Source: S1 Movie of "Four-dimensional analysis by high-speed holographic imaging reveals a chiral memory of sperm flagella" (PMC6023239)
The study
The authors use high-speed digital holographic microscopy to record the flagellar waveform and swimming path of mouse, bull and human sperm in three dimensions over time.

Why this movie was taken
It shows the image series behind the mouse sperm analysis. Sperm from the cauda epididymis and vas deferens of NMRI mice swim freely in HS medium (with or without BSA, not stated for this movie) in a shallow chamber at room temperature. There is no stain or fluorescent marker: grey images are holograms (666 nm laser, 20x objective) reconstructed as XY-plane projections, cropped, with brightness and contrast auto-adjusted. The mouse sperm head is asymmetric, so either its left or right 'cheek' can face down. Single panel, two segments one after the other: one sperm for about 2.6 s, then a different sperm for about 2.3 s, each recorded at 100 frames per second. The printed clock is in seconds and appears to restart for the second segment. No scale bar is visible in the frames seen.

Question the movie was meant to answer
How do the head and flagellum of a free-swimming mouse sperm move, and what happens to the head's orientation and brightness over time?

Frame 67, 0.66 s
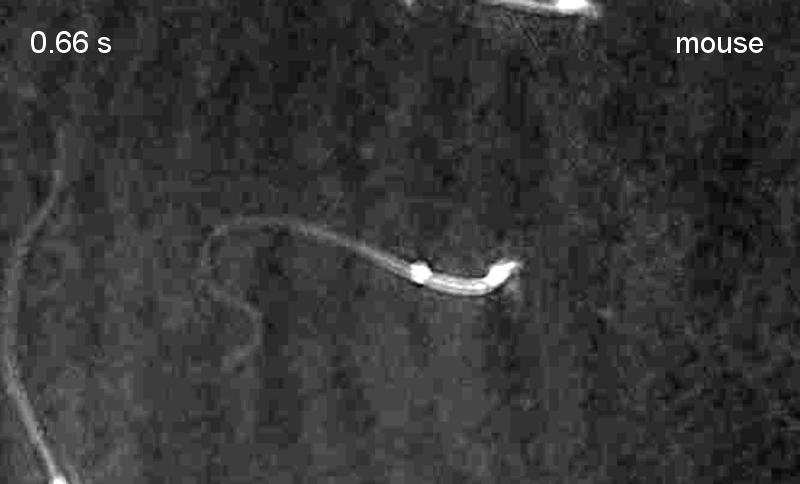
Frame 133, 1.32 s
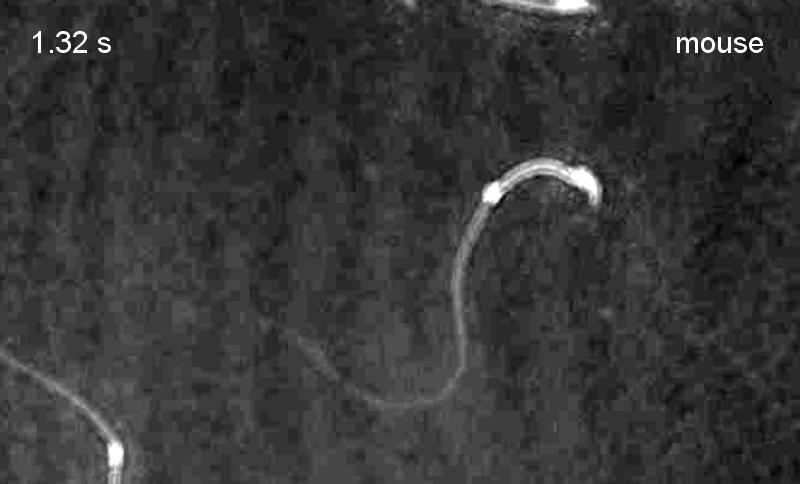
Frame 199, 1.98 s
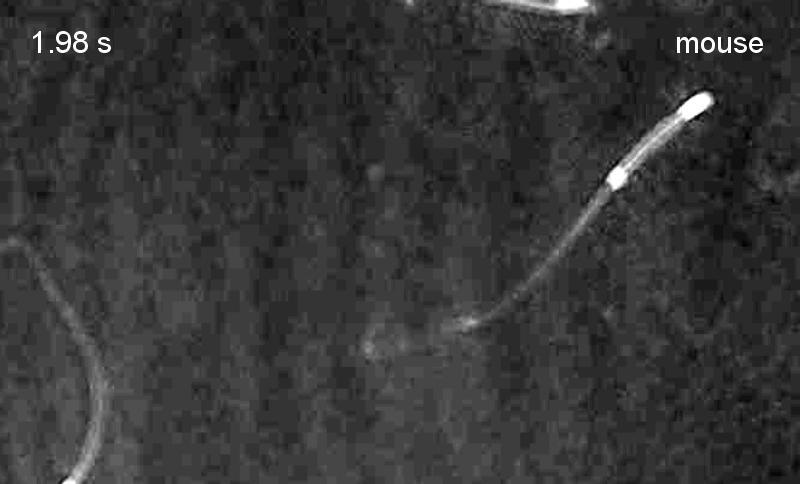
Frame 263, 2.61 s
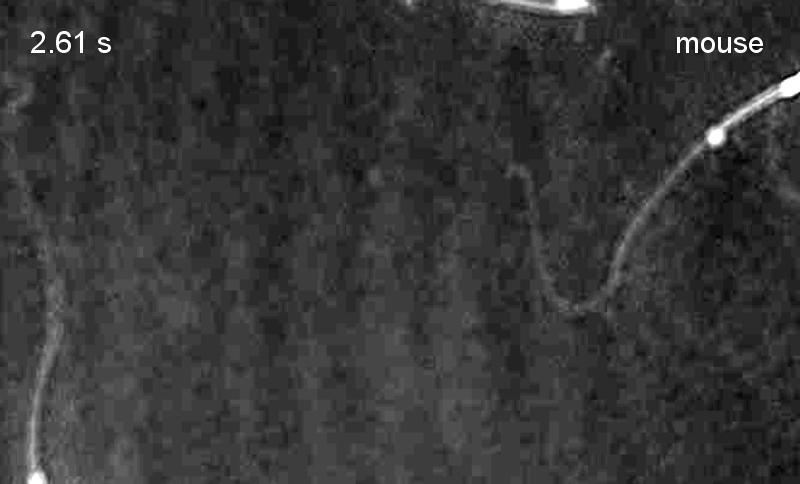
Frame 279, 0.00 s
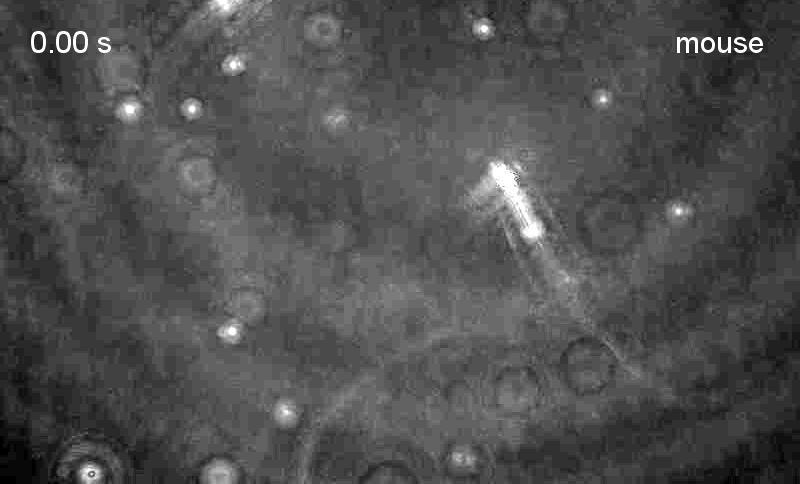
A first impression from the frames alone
Strong scatter flashes seem to accompany only every other head turn (hook right to left). Seen: strong fringes or a one-sided flare beside the head occur near 0.70-0.74 s, 1.48 s and 2.34-2.41 s. All three fall in turns that take the hook from the cell's right to its left, and they are about 0.8-0.9 s apart. The opposite turns (0.20-0.31, 1.04-1.25, 1.98 s) show a cleaner rod or blunt head with weaker fringes. Inference: a head rocking back and forth would pass through the same edge-on pose each time. A head rolling one way would show alternate edges (hook side up, then hook side down). Alternating flashes therefore favour sustained one-way rolling, which the notes left unresolved. Alternatives are a height or pitch change once per roll, or chance, since only three turns of each kind are seen.

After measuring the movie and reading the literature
Sperm head flashes at every half-turn
In two mouse sperm the head flared on every half-turn of its roll, somewhat more when the hook swung right to left, but the flare also follows head height and focus, so it cannot show whether the cell spins one way or rocks.

The decisive test, flare strength at matched head height in raw holograms, cannot be run on this saturated, compressed movie. What can be checked goes against the finding as written.

A mouse sperm head is a thin hooked plate that stands briefly on edge as it rolls from one cheek to the other. The first reader saw strong flares only when the hook swung from the cell's right to its left. After aligning every frame of the first sperm to its own axis, I find a flare in 6 of 6 turns: 20-27 grey levels for left-to-right, 30-31 for right-to-left, and at most 12 outside turns. The turn described as clean flares at frames 107-109 and 121-124.

A graded difference remains. In the default window the broad glow is larger for right-to-left turns in both sperm, with three or four turns of each kind. It weakens in some windows for the second sperm, and it is absent for fine fringe energy. Without background subtraction the directions overlap.

Could this mean one-way rolling? Height and focus vary with the turns too, so the step does not follow. In the first 0.8 s of the first sperm, the glow tracks the height of the head end taken from the paper's own animation (r = 0.62). Both flashes sit on height peaks, and the brighter one is about 3 micrometres higher. That is one turn of each kind. Height is not sufficient: a similar peak outside a turn gave little glow. Matching frames by midpiece width, a focus proxy, gave a mixed result. In the second sperm the two turn types are visibly defocused in different ways, and the paper tracks its rolls to opposite heights; the first sperm's two measured rolls were not opposite. The cause of the asymmetry is therefore untested, with edge-on pose combined with height or focus the likeliest. The side on which the flare starts did not give the direction of roll either.

The asymmetry is already printed, without comment: in Figure 2E the three left-cheek-to-right-cheek peaks, near 1.8, exceed the four opposite peaks, 1.44-1.65. By matching turn times to Figure 3B I infer that these are the right-to-left turns. The text reports only that each roll brightens the head.

One-way or alternating rolling is genuinely disputed. The same group judged productive rolls always counterclockwise in 2014 and alternating in 2018. In human sperm, head contrast depends on focal plane and the moving flash can run opposite to true rotation. Flash strength in these two mouse cells should not be used to decide it.

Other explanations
1. Sustained one-way rolling showing alternate edges (first reader). For: predicts unequal turn types; the same group in 2014 judged productive rolls always CCW. Against: rocking with different heights predicts the same; flashes occur in 6 of 6 turns; no test here reads roll sense. As the cause of the asymmetry about 15%. One-way rolling itself is undecided, not excluded.
2. Rocking through one identical edge-on pose at one height. For: the paper's alternating CW/CCW assignment. Against: it predicts equal flares, and head Z differed between the two turns measured in cell 1 and between the two roll types in cell 2. About 5%.
3. Chance or processing (saturation, JPEG, auto-contrast, edge). For: few turns, post hoc metric, null fringe energy, one window with AUC 0.69, overlap without background subtraction. Against: same sign in 2 of 2 cells and in the authors' own trace for cell 2 (Fig 2E). About 15%.
4. Side order of the flare as a roll-sense readout: lags were small against a null sd of 3.1 frames and changed sign with the window. Not informative.

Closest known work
Nearest: PMC6023239 (source, opened): Fig 2E already shows taller flashes at one roll type for cell 2, uncommented. New here is only the same order in cell 1, and that it flares in both turn types.
PMC10729817 (opened, passages): human head contrast depends on focal plane (planes 4.8 um apart), and the moving "flash of light" runs opposite to the true rotation. Same warning against the inference; differs in species and in using image stacks.
PMC4354980 (2014, opened, passages): mouse head brightness peaks at or slightly before each cheek change; productive rolls judged always CCW; abortive attempts flash too, so the signal is "not a reliable indicator of rolling". No strong/weak comparison by direction in the passages read.
PMC9502204 (opened, passages): same DHM flash method, alternating CCW/CW; no asymmetry by turn in the passages read.
PMC9790903 (search abstract only, not opened): off-focus intensity used to read human sperm orientation and chirality in an optical trap.

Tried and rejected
Automatic hook-side score: too noisy edge-on; turns set by eye from the aligned montage.
Glow without background image: illumination drift, directions overlap.
Order of left and right flare as roll sense: not robust.
Cell 2 head-box brightness: saturated, directions overlap.
High-frequency fringe energy: no direction effect.
Glow at matched midpiece width: mixed, inconclusive.
My earlier idea that both cells roll at opposite heights: dropped for cell 1, where both measured rolls are at high Z.
Six literature searches found no paper on strong/weak alternation by roll direction.

